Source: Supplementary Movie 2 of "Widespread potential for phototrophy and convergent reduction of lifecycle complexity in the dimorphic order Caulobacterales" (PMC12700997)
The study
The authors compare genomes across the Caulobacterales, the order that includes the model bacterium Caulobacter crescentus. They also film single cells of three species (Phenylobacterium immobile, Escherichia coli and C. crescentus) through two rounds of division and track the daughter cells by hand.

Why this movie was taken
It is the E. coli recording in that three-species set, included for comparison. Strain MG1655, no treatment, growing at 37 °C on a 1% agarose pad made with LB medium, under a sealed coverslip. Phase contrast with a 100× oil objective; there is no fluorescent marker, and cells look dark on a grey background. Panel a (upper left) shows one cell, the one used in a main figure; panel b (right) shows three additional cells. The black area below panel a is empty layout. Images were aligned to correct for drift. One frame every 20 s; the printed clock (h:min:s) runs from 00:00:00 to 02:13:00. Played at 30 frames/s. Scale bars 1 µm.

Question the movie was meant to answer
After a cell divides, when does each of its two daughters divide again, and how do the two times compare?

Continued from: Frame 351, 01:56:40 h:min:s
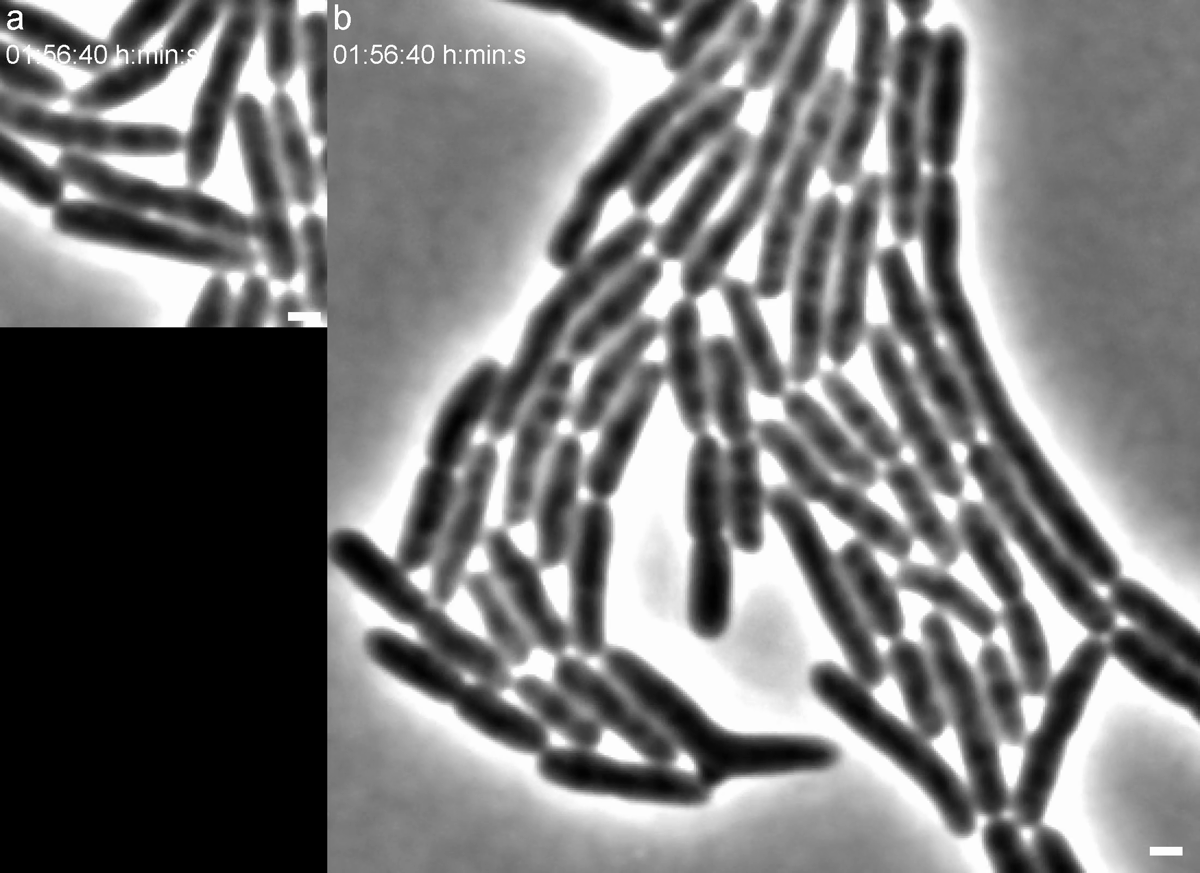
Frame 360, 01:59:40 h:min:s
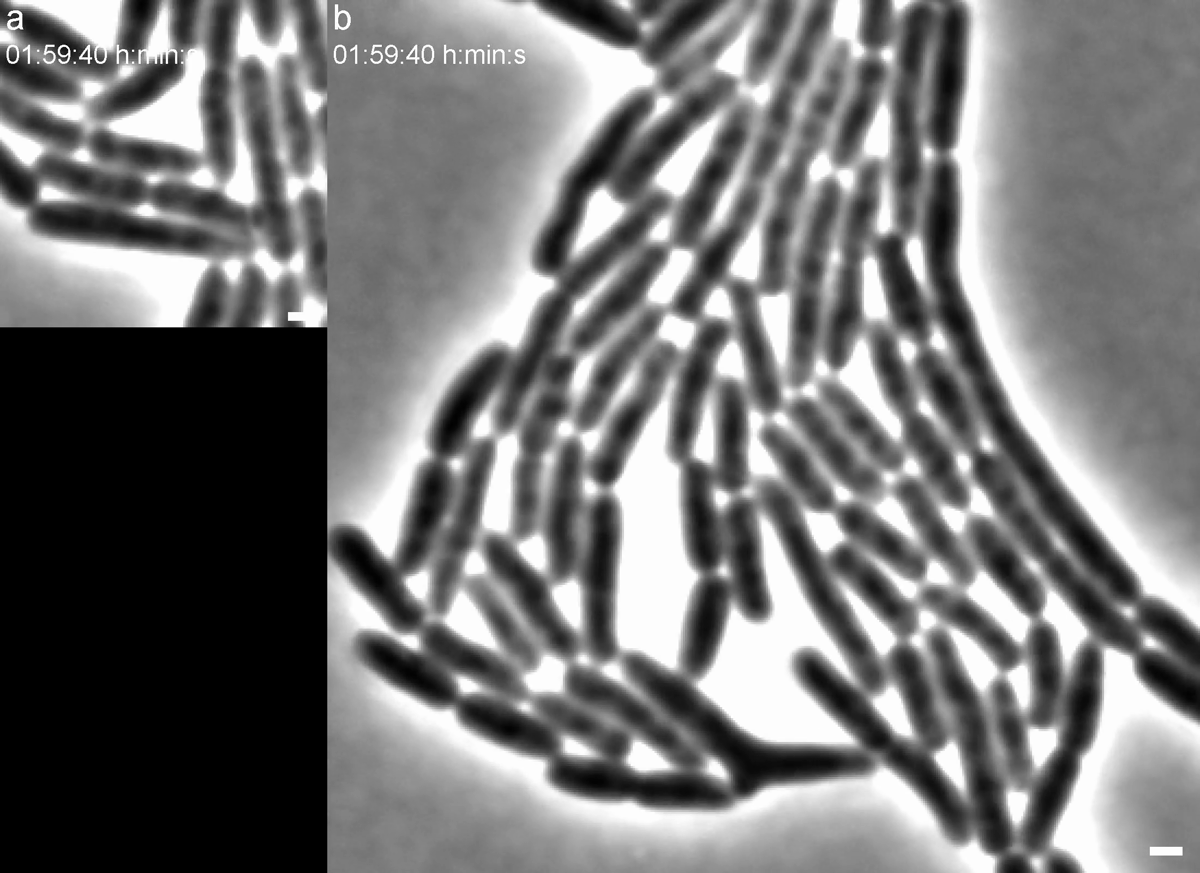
Growth has now closed the bay. The left arm's leading tip advances about 1.2 µm and, in the last minute, touches a right-arm cell. That cell, now nearly 8 µm long, bends and pinches near its middle, close to the contact. Its septum was probably forming already, so contact need not have triggered division. The advancing tip is the long arm of the Y-shaped cell, whose trunk and short stub still join it without a clear septum.

The central pair's septa act as hinges. The outer file's end compartment pivots by 15-20° over about two minutes, while the inner file slides roughly 1 µm farther into the bay. This gradual motion fits push from elongating cells above more than sudden release.

Septation continues near midcell in the lowest left-arm cell, the far right-arm cell, several right-file cells and two in panel a, where a neighbour also swings upright. The straggler's remainder still lacks a clear new cleft, although it grows from about 14 to 15.5 µm. Its recent end cut has therefore not restored normal length, because elongation has already replaced much of what the cut removed.

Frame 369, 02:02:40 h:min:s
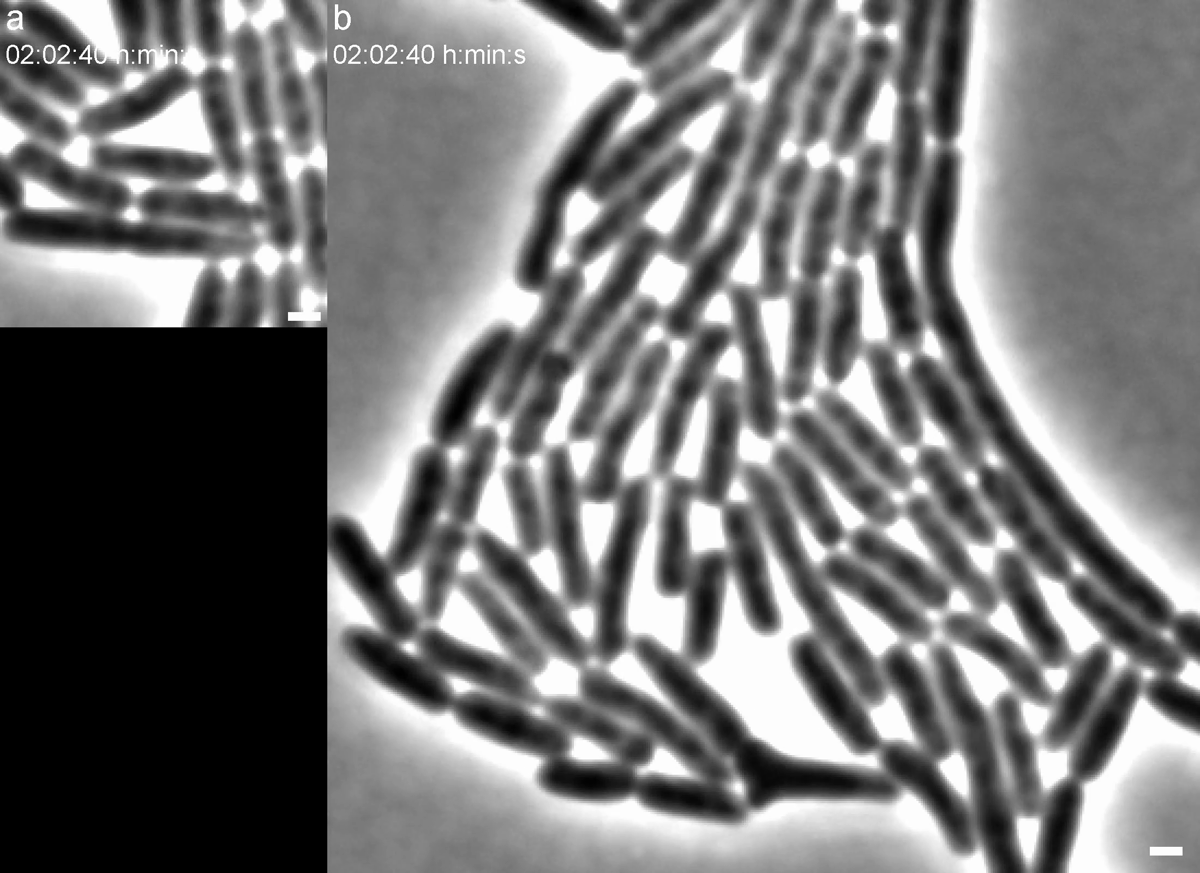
The central pair's outer file has converted its hinged septum into a clean break. With its lower tip nearly against the left arm, the file stays end to end until about 02:01:20. Within the next 20 s the new poles slip sideways, and the compartments now overlap by about 1 µm. The lower one does not advance, so stored axial compression probably escaped sideways; separation now looks complete or nearly so.

The touched right-arm cell has also parted at its mid-cell cleft. Its upper daughter swings about 15° steeper as the left arm's tip pushes in beside the septum. Farther right, a short cell gradually rotates about 30° to lie parallel with its neighbour.

Near-medial division continues in two upper central-file cells, a left-arm cell, one beside the straggler and one in panel a. The straggler reaches roughly 17 µm, about 10% longer, still without a new cleft since its two end cuts. In the Y-shaped cell a narrowing appears across the trunk, just behind the fork. A septum there would divide the trunk from the fork rather than separate the two branches from each other.

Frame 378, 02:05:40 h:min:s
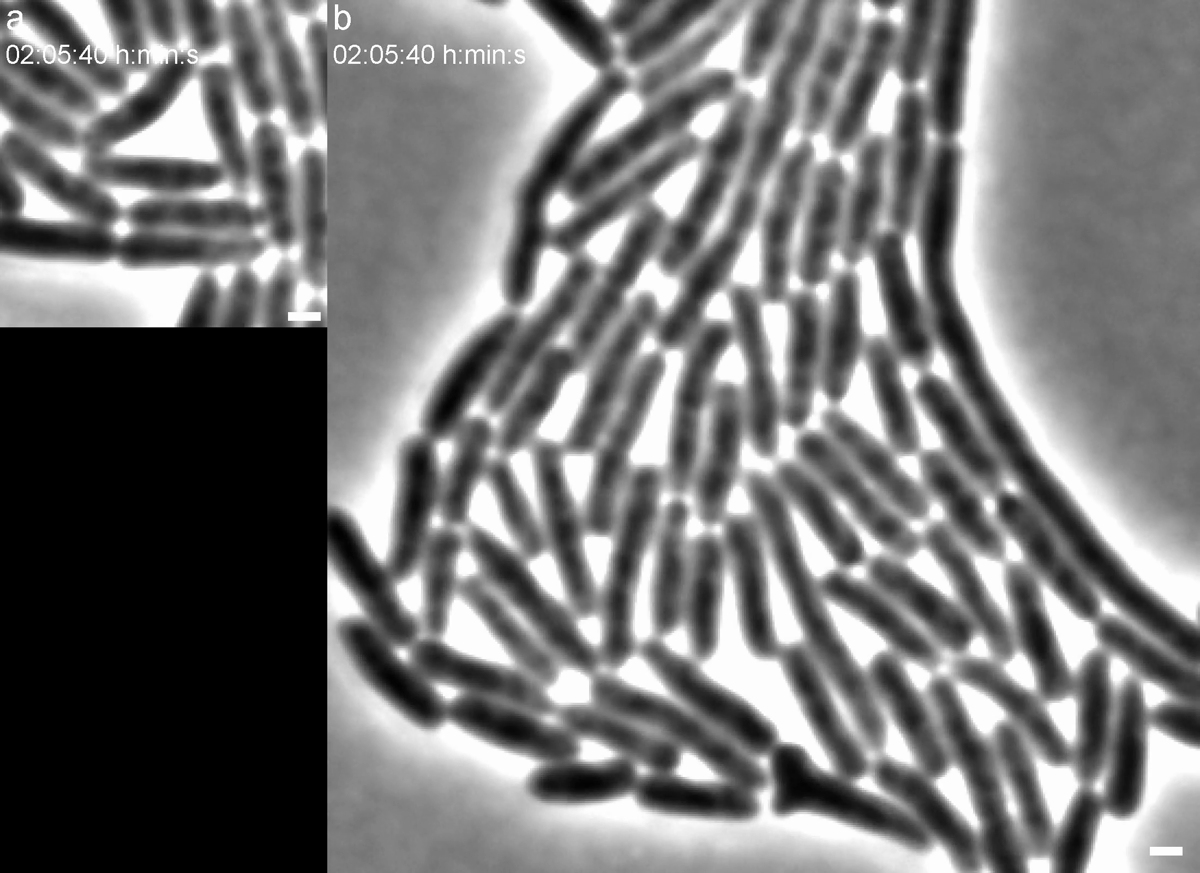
Growth keeps converting fresh poles into sliding contacts rather than end-to-end files. In the central pair, the separated compartments' overlap grows from about 1 to 3 µm while the lower tip hardly advances, confirming that they are independent cells. In the right arm, two neighbours pivot together by about 25° to nearly upright. The outer one's lower pole slips off the cell below within the first minute, but the turn continues gradually, as expected from sustained push by elongating neighbours.

The Y-shaped cell has divided. A cleft closes across its trunk just behind the fork by about 02:03:00-02:03:40, so the trunk becomes a rod with a normal-looking pole while the front daughter keeps the long arm, the stub and a broad, forked rear end. Septation at the junction thus makes one ordinary cell and passes the branch on. The front daughter swings down by roughly 15-20° along the right arm.

The straggler reaches at least 18 µm, partly outside the crop, still without a third cut. A right-arm cell also lengthens uncleft from about 8 to 9 µm, while panel a's long lower cell divides near its middle.

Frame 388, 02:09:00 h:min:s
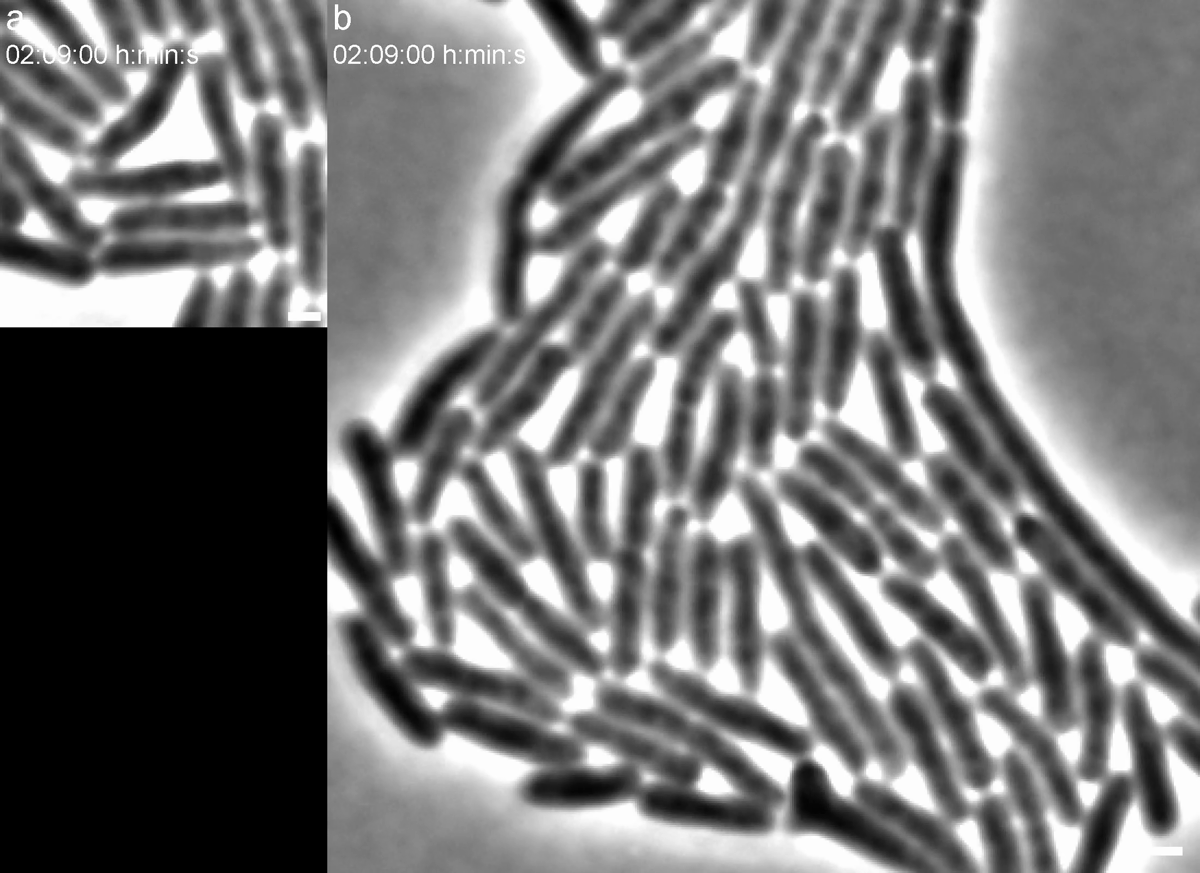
Mid-patch cells are still dividing near their middles, and growth puts the new poles to use as hinges almost at once. At least four central and upper-file cells, each about 5 µm long, become two compartments. In one, the lower half is clearly set apart by about 02:08 and swings roughly 15-20° to upright.

Cells at the edges yield outward. A left-flank cell abuts its upper neighbour until that neighbour's pole slides past on the inner side; it then turns gradually by about 25°, moving its own upper pole nearly 2 µm outward. In the right arm, the cell below the recently righted pair wedges up between them and splays the outer one through vertical. Panel a's lower pair also kinks at its new septum.

The forked cell advances about 0.7 µm and tilts further with both lobes attached, as expected of one branched cell. The straggler still shows no third cut, although its far end lies outside the crop. The remaining bay narrows as its bordering cells elongate.

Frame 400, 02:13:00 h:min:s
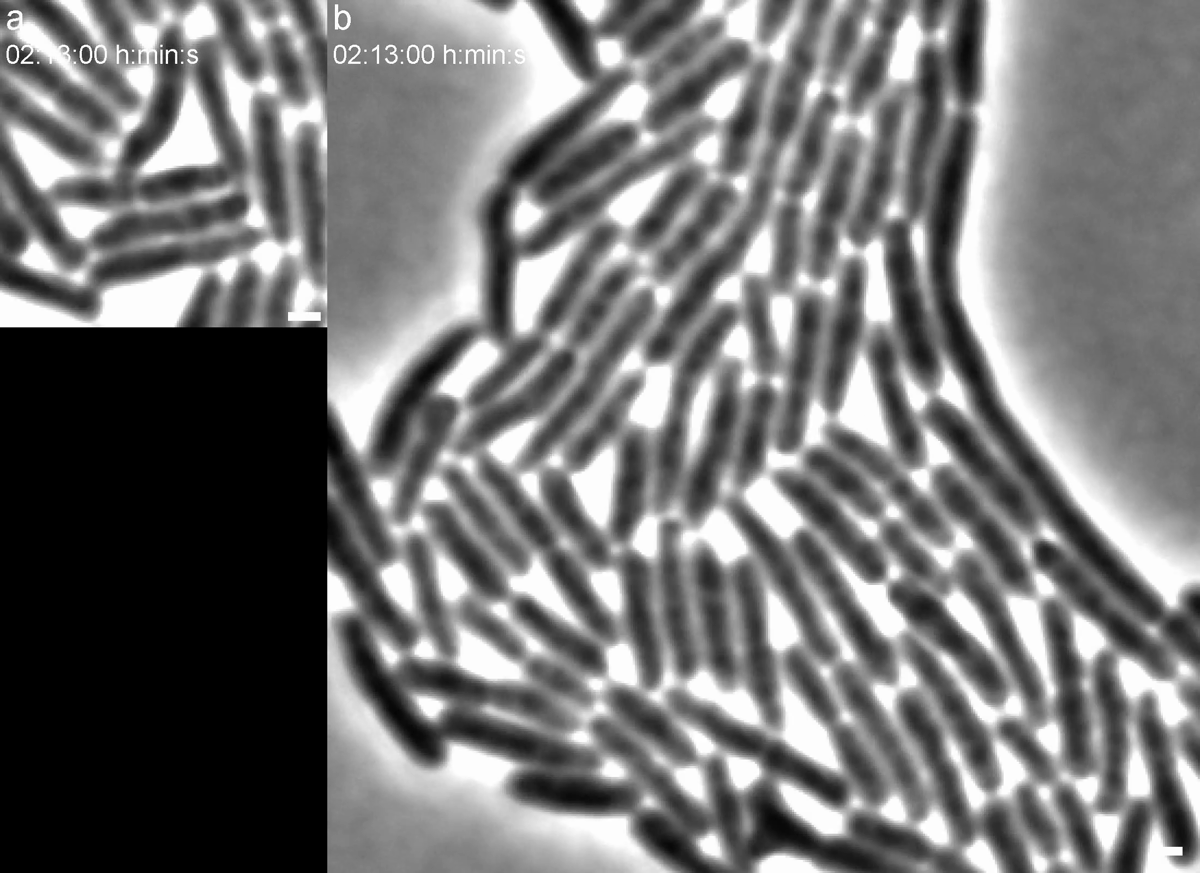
Septation is still turning crowded rods into short units that can reorient, and the recording ends with growth unabated. In the left arm, three long neighbours each divide near their middle; the first has clearly clefted by about 02:11. Over the same minutes a short upright cell swings by 20-30° to lie along them, probably because their elongation closes the space around it.

The panel a cell pinched near its middle has a neighbour's pole pressed at the cleft. That neighbour is now S-shaped, which suggests that compression can bend a rod before it slips.

The forked rear end shifts about 1 µm outward with both lobes attached, further supporting one branched cell. The straggler may be cutting again: a notch appears near the crop edge, but some 17 µm remains undivided and the far side is unseen.

For the sister comparison, the second round gave gaps from a few minutes to about a quarter hour. That fits variable septation timing rather than a fixed daughter programme, although four families cannot exclude a small pole-age bias.

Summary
*E. coli* inserts wall along its sides, and probably an FtsZ-directed septum (not labelled here) cuts the rod near midcell; both daughters resume growth immediately. At the start, one cell was already deeply cleft and three were elongating; the three divided by about 33 min. Second-round divisions ran from about 33 to 61 min, and third-round ones from about 62 min. From then on families lost synchrony, and fourth-round clefts appeared in the oldest by 87 min. Size doubled in about 34 min at first and in roughly 27-30 min by the second cycle; one long cell later doubled in about 21 min, perhaps as cells adapted to the pad. Septation timing varied more than elongation: that upper-right-family cell reached about 15 µm before its first clear cut, at 101 min. Elongating sisters slid into parallel files. From about 75 min, and often after 95 min, cells swung or slipped at fresh septa, sometimes within 20-40 s, probably under compression. The three panel b families merged into one patch by 101 min, and division and growth continued to 02:13:00.

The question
Both daughters divide again without an obvious fixed delay in one. In the oldest family, clefted at the start, one sister is deeply cleft at 33 min and the other shows a waist by 44 min and has split by 49:40, a lag of about 13-16 min. Panel a's sisters cleft at about 44 and 47 min; the lower-right family's at 53-55 min, nearly together; the upper-right family's about 10 min apart, ending near 61 min. The movie answers partly: the sister gaps are clear, but there are only four families, the oldest's birth was not filmed, and phase contrast shows clefts rather than cytoplasmic sealing. Any old-pole or new-pole bias, and the comparison with the other species, remain untested here.

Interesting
1. One cell kept elongating while septation lagged, then cut off end pieces of about 4 µm, first at one end (cleft at 01:41:20) and then at the other (waist from about 01:52, deep by 01:56:40), leaving about 14 µm undivided. It may hold several segregated chromosomes but use few division sites; in FtsZ-starved filaments, unused sites stay available and all divide once FtsZ returns (PMC5061873). The delay is clear; the cause is not. Image FtsZ, nucleoids and an SOS reporter together.

2. In the oldest family, the late sister's daughters divided about 20 min after birth, against about 30 min for the early sister's. Growth continuing through a delayed septum could give daughters a head start, limiting drift. This is suggestive from one family. Track added length, birth size and replication forks in hundreds of lineages.

3. A branched cell arises from one old pole. In the oldest family a pole that was broad and angular by 33 min had two lobes by about 60 min; one lobe grew into a long arm, and at about 02:03 the trunk divided just behind the fork, leaving both lobes on the front daughter. In *E. coli* lacking Min or several low-molecular-weight penicillin-binding proteins, branches are linked to misplaced FtsZ and inert wall (reviewed in PMC5515816); whether that applies to this wild-type cell is unknown. Test with FtsZ and Min reporters and fluorescent D-amino acids.

